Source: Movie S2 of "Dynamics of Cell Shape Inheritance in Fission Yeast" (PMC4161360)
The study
The authors work with Schizosaccharomyces pombe, rod-shaped walled cells that grow at their ends and divide by medial fission. They chose deletion mutants known for often failing to grow axially straight, and measure the curvature of cells and of their progeny over several generations.

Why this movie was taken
It is one of a set of lineage movies, one strain each. Here the strain is tea4Δ, lacking a cell polarity factor that interacts with Tea1. A single starting cell is followed with its progeny, on lectin-coated glass under rich-medium agar at 30°C, so that cells grow as a flat layer. One panel, transmitted light only, no fluorescent marker. Each frame is a maximal intensity projection of the middle 2 µm of a 6 µm z-stack (0.5 µm steps), after image registration. One frame every 10 min, 59 frames; the printed clock runs from 0 to 580 min. Scale bar 10 µm.

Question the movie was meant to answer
What shapes do the cell and its descendants have at birth and before septation, and how do mother and daughter shapes compare?

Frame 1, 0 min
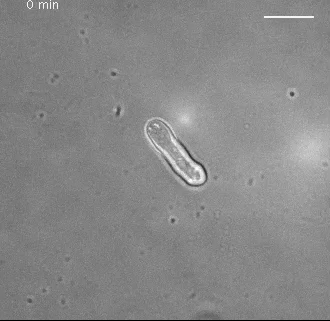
This single fission yeast cell is a walled, turgor-pressurised rod about 15-16 µm long, near or beyond the usual wild-type division length of about 14 µm. It shows no septum, so it is probably late in its growth phase, possibly already in mitosis, which transmitted light cannot settle here.

In normal cells, microtubules lying along the long axis carry Tea1 and Tea4 to the tips. There, Tea4 links these landmarks to the formin For3, whose actin cables guide secretion and wall synthesis, and brings in the PP1 phosphatase Dis2, which helps place Pom1. New ends usually begin growing in G2. From other work, cells lacking Tea4 still build tips, but often grow from one end only and may place growth off axis. Because the wall keeps a record of past growth, the lineage can test whether a bend is inherited, corrected or made anew at each division.

The founder is only slightly irregular: its axis is almost straight, and one flank is indented just before a somewhat swollen end, perhaps a trace of earlier misdirected growth or an old division scar. The edge contrast reverses between the two halves, suggesting a tilt, so apparent width differences need caution. One frame cannot show which tip is growing.

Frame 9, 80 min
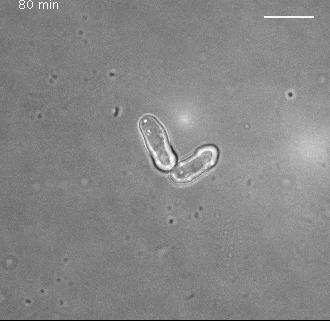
The founder divides and passes its shape on unequally. It has no septum at 10 min but a complete cross-wall at 30 min, so it was probably in or near mitosis at the start. The septum lies slightly toward the swollen end, making that daughter a little shorter. By 40 min the new ends are rounded, as expected when glucanases such as Eng1 and Agn1 dissolve the septum's middle layer and edge, and turgor pushes the freed walls outward.

The sisters stay nearly in line at 50 min, then hinge into a V by 70 min while touching at their new ends. Uneven release of the old wall probably lets one side act as the hinge; this turns whole cells and is not bent growth.

The longer daughter is nearly straight. Its sister inherits the founder's indented flank and swollen old end, so it is born bent, supporting the wall as shape memory. Both have since lengthened modestly, but the growing end remains unclear.

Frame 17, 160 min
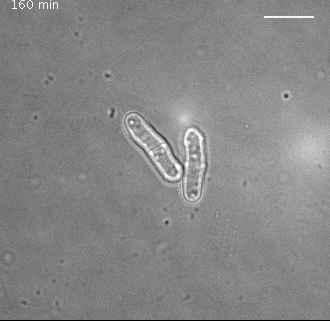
Both daughters have grown through a cycle, and the longer one is dividing: it reaches about 16 µm, shows no clear septum at 150 min and has a cross-wall at 160 min, slightly nearer its new end. The shorter sister, about 14 µm, lags, with no definite septum. Elongation slows by 150-160 min, consistent with growth pausing as actin shifts from tips to the division ring.

The shorter daughter extends mainly from its new end. From 120 to 150 min its swollen old end stays nearly still and keeps its distance from a flank corner, while the opposite tip advances almost 2 µm past its sister. The longer daughter probably grew mostly at its old end, though rotation makes this less certain. In other work, tea1Δ and tea4Δ sisters commonly show this opposite-end monopolar growth, one failing at its new end and the other at its old end (PMC3475658).

The inherited indentation persists, but fairly straight new wall dilutes the bend. The V narrows as whole cells pivot and slide.

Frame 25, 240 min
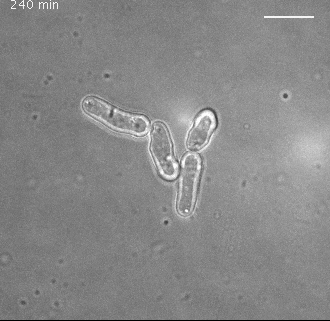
The second generation divides almost synchronously, and its daughters resume tip growth with unequal inherited shapes. The lagging sister has a complete septum by 170 min; both pairs have rounded, separating ends by 190 min. Its septum lies nearer the swollen, indented end, giving a short, misshapen daughter that grows only to about 9 µm by 240 min. Its straighter sibling reaches about 13 µm.

That sibling extends mainly from its old end: a flank corner stays close to the new end while the far portion lengthens. The shorter left-hand daughter instead appears to extend from its narrowing new end, leaving its bulbous old end behind. Both fit a rule known from tea1Δ and tea4Δ: a daughter inheriting the growing end reuses it, while the other starts at the new end.

The longest cell, about 14.5 µm, was straight at 210 min but now curves gently, suggesting newly misplaced growth, though which end is responsible is unclear. Its dark bar is stationary debris it has overlapped, not a septum.

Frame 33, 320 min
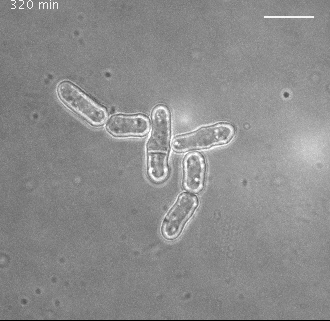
Three of the four cells divide, each nearer the end that has not been growing. The left cell and the straight lower cell lengthen at their inherited old ends while their new ends barely move. The left cell shows a forming cross-wall by 280 min and has split by 300 min. Paired flank spots in the lower cell at 290 min suggest a septum growing inward; the wall is complete at 300 min and the cell parts by 310 min. The central cell extends its narrow new end by about 3 µm, and by 310 min its cross-wall leaves only 5-6 µm at the bulbous old end.

In other work, Tea4 is needed to put Pom1 on the cell cortex (PMC6524964), and Pom1 at tips keeps the division organiser Mid1 away. Losing that block at the non-growing end could explain this bias, though an off-centre nucleus could too.

The small indented cell grows from about 9 to 12.5 µm without a septum, consistent with size-controlled division. Its fairly straight extension fits new-end growth. The left cell's bend is largely divided between its daughters, which hinge apart as straighter rods.

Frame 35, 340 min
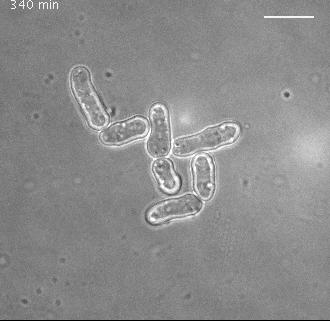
The central cell completes fission, bringing the lineage to seven cells. Its finished cross-wall at 320 min is replaced by two rounded ends by 330 min, and by 340 min the small daughter has tilted while still touching its sister. That daughter, only about 7 µm long, keeps the bulbous old end and a shoulder on one flank, so its crooked shape is largely inherited. The darker rim there may reflect tilt out of the layer. Its sister is about 11 µm, though part of both cells' gain is the septum bulging outward under turgor.

The two earlier sister pairs elongate slightly and hinge to nearly right angles, again without the individual cells bending to match.

The indented cell reaches about 14 µm, still unseptated. Its flank corner moves away from the new end but stays about the same distance from the old end. This strengthens the case for new-end growth, with the tip probably pushing against the central cell and driving its own body outward.

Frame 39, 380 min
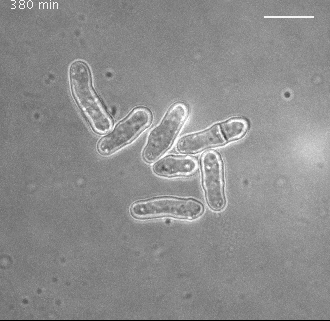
The indented cell now divides, again nearer its non-growing end. It has no clear septum at 360 min, but a cross-wall at 370 min that leaves about 9.5 µm on the growing new-end side and only about 5 µm at the swollen old end. That stub is set to inherit most of the old irregularity. Septa here are about 200 min apart, against some 120-130 min in its longer-born sibling, as expected if small cells must grow longer before mitosis.

The other six cells elongate, adding roughly 2-3 µm each. The upper left cell makes its own bend: wall added at its old end runs off the older axis, while the flank corner stays about as far from the new end. This fits poorly aligned growth without Tea4. Paired flank spots there at 380 min suggest its own septum is starting. The bottom cell also extends mainly at its old end, though flattening may add apparent length. The central cell now tapers at both ends, so its growing end is uncertain. The small bulbous daughter turns by about 70° while this sister tips some 35° the other way, folding the nearly in-line pair into a sharp V by whole-cell rotation; it reaches about 9 µm.

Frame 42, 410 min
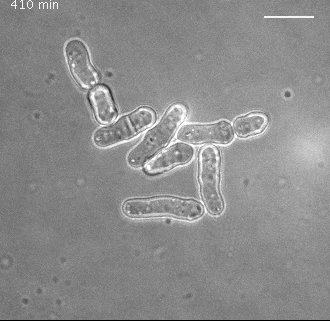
The lineage reaches nine cells through two more lopsided fissions, and a third has begun. The upper left cell has a cross-wall by 390 min nearer its quiet new end, which leaves the bend in the longer, growing-end piece. By 410 min it has split into an 11 µm daughter and an 8 µm stub. Both now look fairly straight, probably because release lets them roll or settle flat, so how the bend was shared is uncertain.

Its sister builds a complete septum by 410 min nearer its upper end, probably its old end. This fits the same bias if it grew at the new end, as the inheritance rule predicts.

The indented cell's daughters separate by 390 min. The stub is irregular, but the longer daughter keeps a flared shoulder at its new end, so the irregularity is shared more than I expected.

The bottom cell reaches about 16.5 µm by old-end growth, still unseptated. The central cell, about 16 µm, advances mainly beside its bulbous sister, suggesting new-end growth, though it also pivots. That sister swings nearly parallel to it.

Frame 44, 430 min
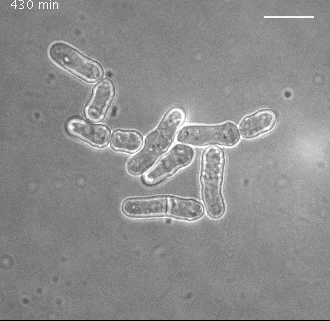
The lineage reaches ten cells, and its bottom cell commits to another off-centre division. The septated cell beside the upper stub swings as a unit by 420 min, then splits by 430 min into a daughter of about 9.5 µm and a stub of about 6 µm against the central cell.

The bottom cell stops lengthening at about 16.5-17 µm. Its cross-wall is faint at 420 min and distinct at 430 min, leaving about 7 µm at the quiet new end and 9.5 µm at the growing old end, the same bias as before.

The indented cell's longer daughter reaches about 12 µm. Its flared new end moves outward unchanged while its other tip stays against the central cell, so it probably reuses the inherited growing end and pushes itself and its stub outward.

The upper left daughter stays nearly straight while its stub now looks slightly curved, although it looked straight when born. A change that quick more likely reflects rolling than bent growth, so how they shared their mother's bend remains uncertain.

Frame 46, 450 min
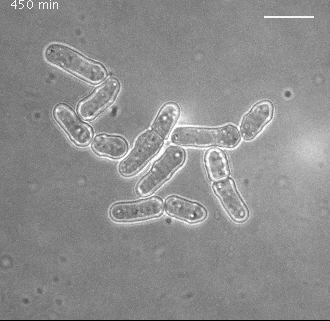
Three cells of this generation are now at successive stages of division, all off-centre. The bottom cell parts by 440 min, and its sisters hinge by 450 min. The upright right-hand cell builds its cross-wall by 440 min and is already coming apart at 450 min, leaving about 6.5 µm at its old end and 9.5 µm at its new end. That fits new-end growth, as expected for the daughter that inherited a quiet old end.

The central cell has a cross-wall by 440 min, giving about 6.5 µm at its narrow upper end and 11 µm beside its bulbous sister. If the lower end was the grower, the bias holds, but the cell had switched away from its inherited growing end, so the inheritance rule is not absolute. The septum meets a flank shoulder, so a narrow daughter and a broader one will inherit unequal shapes.

The indented cell's longer daughter reaches about 14 µm; its tip advances with the displaced central cell while its flared end stays put. It shows no convincing cross-wall. Other sisters mostly elongate and pivot.

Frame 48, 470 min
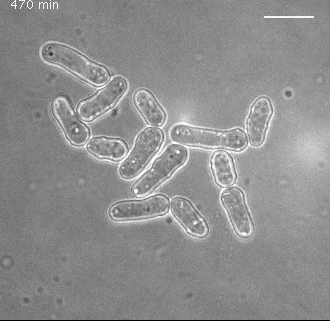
The central cell completes fission, bringing the lineage to thirteen cells. Its cross-wall is gone by 460 min, replaced by two rounded new ends, and by 470 min the small, narrow daughter has swung almost 60° while still touching its broader sister. The speed points to wall release and turgor turning a whole cell, not to bent growth. The upright pair also rounds off and separates.

The bulbous daughter reaches about 14 µm without a definite septum. Its narrow new end advances while a flank shoulder still sets off the broad old end, so new-end growth adds a slimmer segment and leaves the inherited deformity behind.

The indented cell's longer daughter grows to about 15.5 µm, with no clear cross-wall. Its flared end and shoulder shift outward together while the other tip stays against its neighbours, supporting growth at that tip.

The upper stub extends mainly at its new end, as expected if its old end was quiet.

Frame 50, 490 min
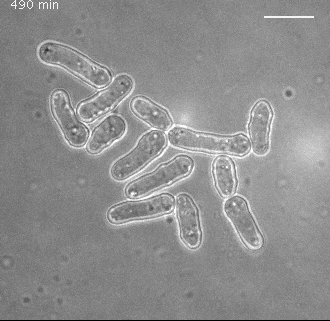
The lineage spends this interval growing, with no new fission or definite septum among its thirteen cells. Most add roughly 1-1.5 µm, as tip secretion and wall synthesis would allow.

The bent left cell extends mainly at its upper old end, while its flank concavity and lower end barely move. That tip probably came from its mother's growing end, so reuse fits, and its off-axis course makes a fresh bend. The broader central daughter likewise lengthens below its flank shoulder, probably reusing its inherited growing end and leaving the broad part unchanged.

The left cell's stub swings by about 60°, in two steps of roughly 25-35° at 480 and 490 min, and one bottom sister turns about 30°. Both keep their outlines, so whole cells are pivoting at their new-end contacts.

The indented cell's longer daughter reaches about 16.5-17 µm without a clear cross-wall. The bulbous daughter lengthens little, perhaps nearing division. Its shoulder now shows more on the opposite flank, suggesting the cell rolled, which makes its growth and curvature harder to judge.

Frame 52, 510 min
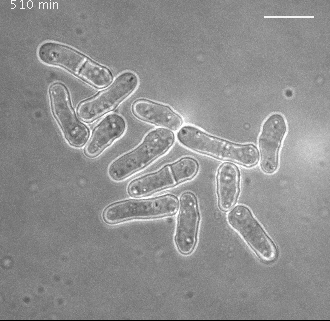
Two more cells stop elongating and commit to division, again off-centre. The upper left cell and the bulbous daughter both gain a cross-wall by 500 min, which is sharper at 510 min, so glucan synthesis has probably moved from tip to septum. The upper left cell, about 16.5 µm, leaves roughly 9.5 µm at its growing upper end and 6.5 µm at the quiet one. Its septum meets the concave flank, so the bend will be split between two straighter daughters.

The bulbous daughter's septum lies by its shoulder, leaving about 6 µm on what is probably the broad old end and 8 µm on newer wall. Its septa are about 190 min apart, against 110 min in the longer-born upper left cell, again fitting size control.

The indented cell's longer daughter shows aligned bright spots about 7 µm from its flared end, possibly an early septum, and its whole body pivots by about 10°. Most other cells add 1-2 µm. No pair has separated, so the lineage still has thirteen cells.

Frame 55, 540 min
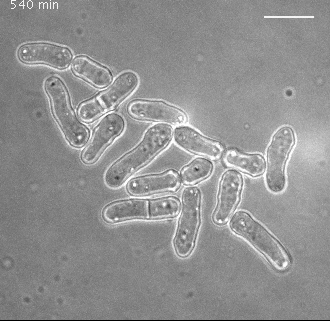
Three fissions bring the lineage to sixteen cells, and two more divisions begin. The upper left cell parts by 520 min and the bulbous daughter by 530 min. The indented cell's longer daughter confirms its suspected septum at 520 min and splits by 530 min, so wall release can follow a complete septum within about 10 min, against some 30 min in the bulbous daughter. Its piece beside the growing tip was about 9.5-10 µm at septation, against 7.5 µm for the flared one, which keeps the old waist. Rounding new ends lengthen this pair and push its neighbour outward.

The bottom left sister and the upper stub stop elongating and gain cross-walls at 530-540 min. The former leaves about 6.5 µm at its quiet new end and 8-8.5 µm at its old end; the stub is more uneven, about 5 and 9 µm, fitting the bias if its upper end was growing.

The upper left sisters hinge further; the longer keeps a slight curve, so the bend was only partly diluted. The broader central daughter reaches nearly 18 µm unseptated, mostly by lower-end growth.

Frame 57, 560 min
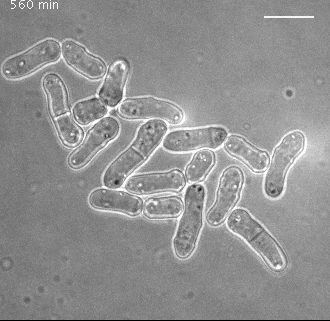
The lineage reaches eighteen cells, and three more begin dividing. The bottom left sister and upper stub have both come apart by 550 min and have rounded new ends by 560 min. The upper stub's longer daughter swings about 30° against its sister as the wall lets go, and its darker edges suggest tilt out of the layer.

The left cell has a faint cross-wall at 550 min; the broader central and lower right cells gain theirs between 550 and 560 min. All three septa are off-centre, though the lower right one only mildly. The left cell leaves about 6.5 µm on the probably quiet new end and 9 µm beside the growing tip, and the lower right cell about 7 and 8 µm. The central septum lies by the flank shoulder, with about 7.5 µm of old, broad wall on one side and 10.5 µm toward the growing lower tip on the other, so the bias persists and again separates old wall from newer wall.

The indented lineage's 9.5 µm daughter is now about 13 µm. A line near its new end is probably a birth scar or overlap, since it is only 30 min past separation. Elsewhere, growth and separation turn neighbours as whole cells.

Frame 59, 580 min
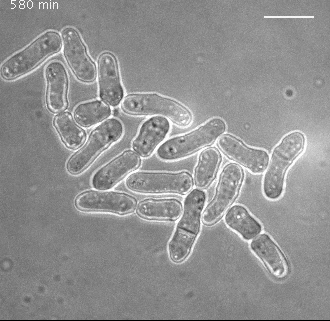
The lineage ends at twenty-one cells, three fissions having separated and one, probably two, more begun. The left cell parts by 570 min, the central and lower right cells by 580 min. The central upper daughter is short and broad, its sister longer and slimmer on newer wall, so septum position again sorts old shape from new.

The bottom cell's cross-wall is faint at 570 min and distinct at 580 min, leaving about 9 and 6.5 µm. If this is the daughter born at about 7 µm, it took some 140 min between septa, against about 100 in its longer sister. The far-right cell, the indented cell's short stub, shows a line right across it at 580 min, probably a cross-wall, though fainter lines in this cell at 510-530 min came and went. If so, its septa are about 210 min apart. Both fit size control. That wall would meet the bend, so its daughters should be straighter.

The line in the indented lineage's longer daughter is gone by 570 min, confirming no septum. Division thus dilutes inherited bends, while misplaced tip growth makes new ones.

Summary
Fission yeast cells lengthen by wall synthesis at their tips, then split through a cross-wall, so each daughter inherits old wall and adds new. Without Tea4, which links microtubule-delivered landmarks to actin and Pom1 at tips, these cells still made polarised rods. Most seemed to grow mainly from one end, though pivoting often hid which.

One slightly irregular 16 µm founder had a complete septum by 30 min. Its daughters septated at 160-170 min, giving four cells by 190 min. Three septated at about 280-310 min and the short, indented fourth at 370 min. Staggered divisions followed, reaching thirteen cells by 460 min and twenty-one by 580 min, one of them septated and another probably so. Septa usually lay nearer the end judged quiet, so sisters often differed in length. They hinged apart and pushed neighbours while keeping their outlines. Old deformities persisted, septa divided bends, and off-axis tip growth made new ones.

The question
The movie answers partly. Daughters are born as short rods of about 5-11 µm, straight, gently bent, or swollen at one end. Before septation most are 14-18 µm, often curved or shouldered. Daughters are commonly straighter than their mother because the septum cuts the bend (290-310, 500-520 min), but some keep an old deformity (320-340, 520-530 min). Later growth bends some straight-born cells (210-240, 330-360 min) and adds slimmer, straighter wall to misshapen ones (450-480 min). Sisters can therefore differ markedly.

Shape comparisons are mostly by eye, and rolling or tilt alters apparent curvature (410-430 and 490 min). One lineage, even beside the study's single wild-type lineage, cannot show how heritable shape is or how much of it comes from losing Tea4.

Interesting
1. Septa repeatedly lie nearer the apparently quiet end (320, 430, 500 min). The shorter side usually holds about 32-44% of the length, against 45-50% for six clear septa in the study's wild-type movie. Weakened Pom1 inhibition of Mid1 there is possible, since Tea4 is needed for cortical Pom1 (PMC6524964), as is an off-centre nucleus. I am confident of the asymmetry, moderately of its direction. Imaging Pom1, Mid1 and nuclei with a pulse-labelled wall, and restoring Pom1 to both tips, would test this.

2. Short-born cells take longer between septa: about 190-210 min for those born at 5-6 µm, against 100-130 min in longer-born cells. Size control seems likely, but the sample is small and some identities are uncertain. Many lineages with a septum marker, compared with cells altered in Wee1 or Cdr2, would test it.

3. Many daughters seem to reuse an inherited growing end or start at the new end, the pattern reported for tea1Δ and tea4Δ sisters (PMC3475658), but the central cell apparently switched ends before its 440 min septum. Without Tea4, contact with neighbours or residual landmarks might choose the end. My confidence is low because the cell pivoted. Lectin pulse-chase with a Cdc42 activity reporter, in isolated and crowded cells, could test this.

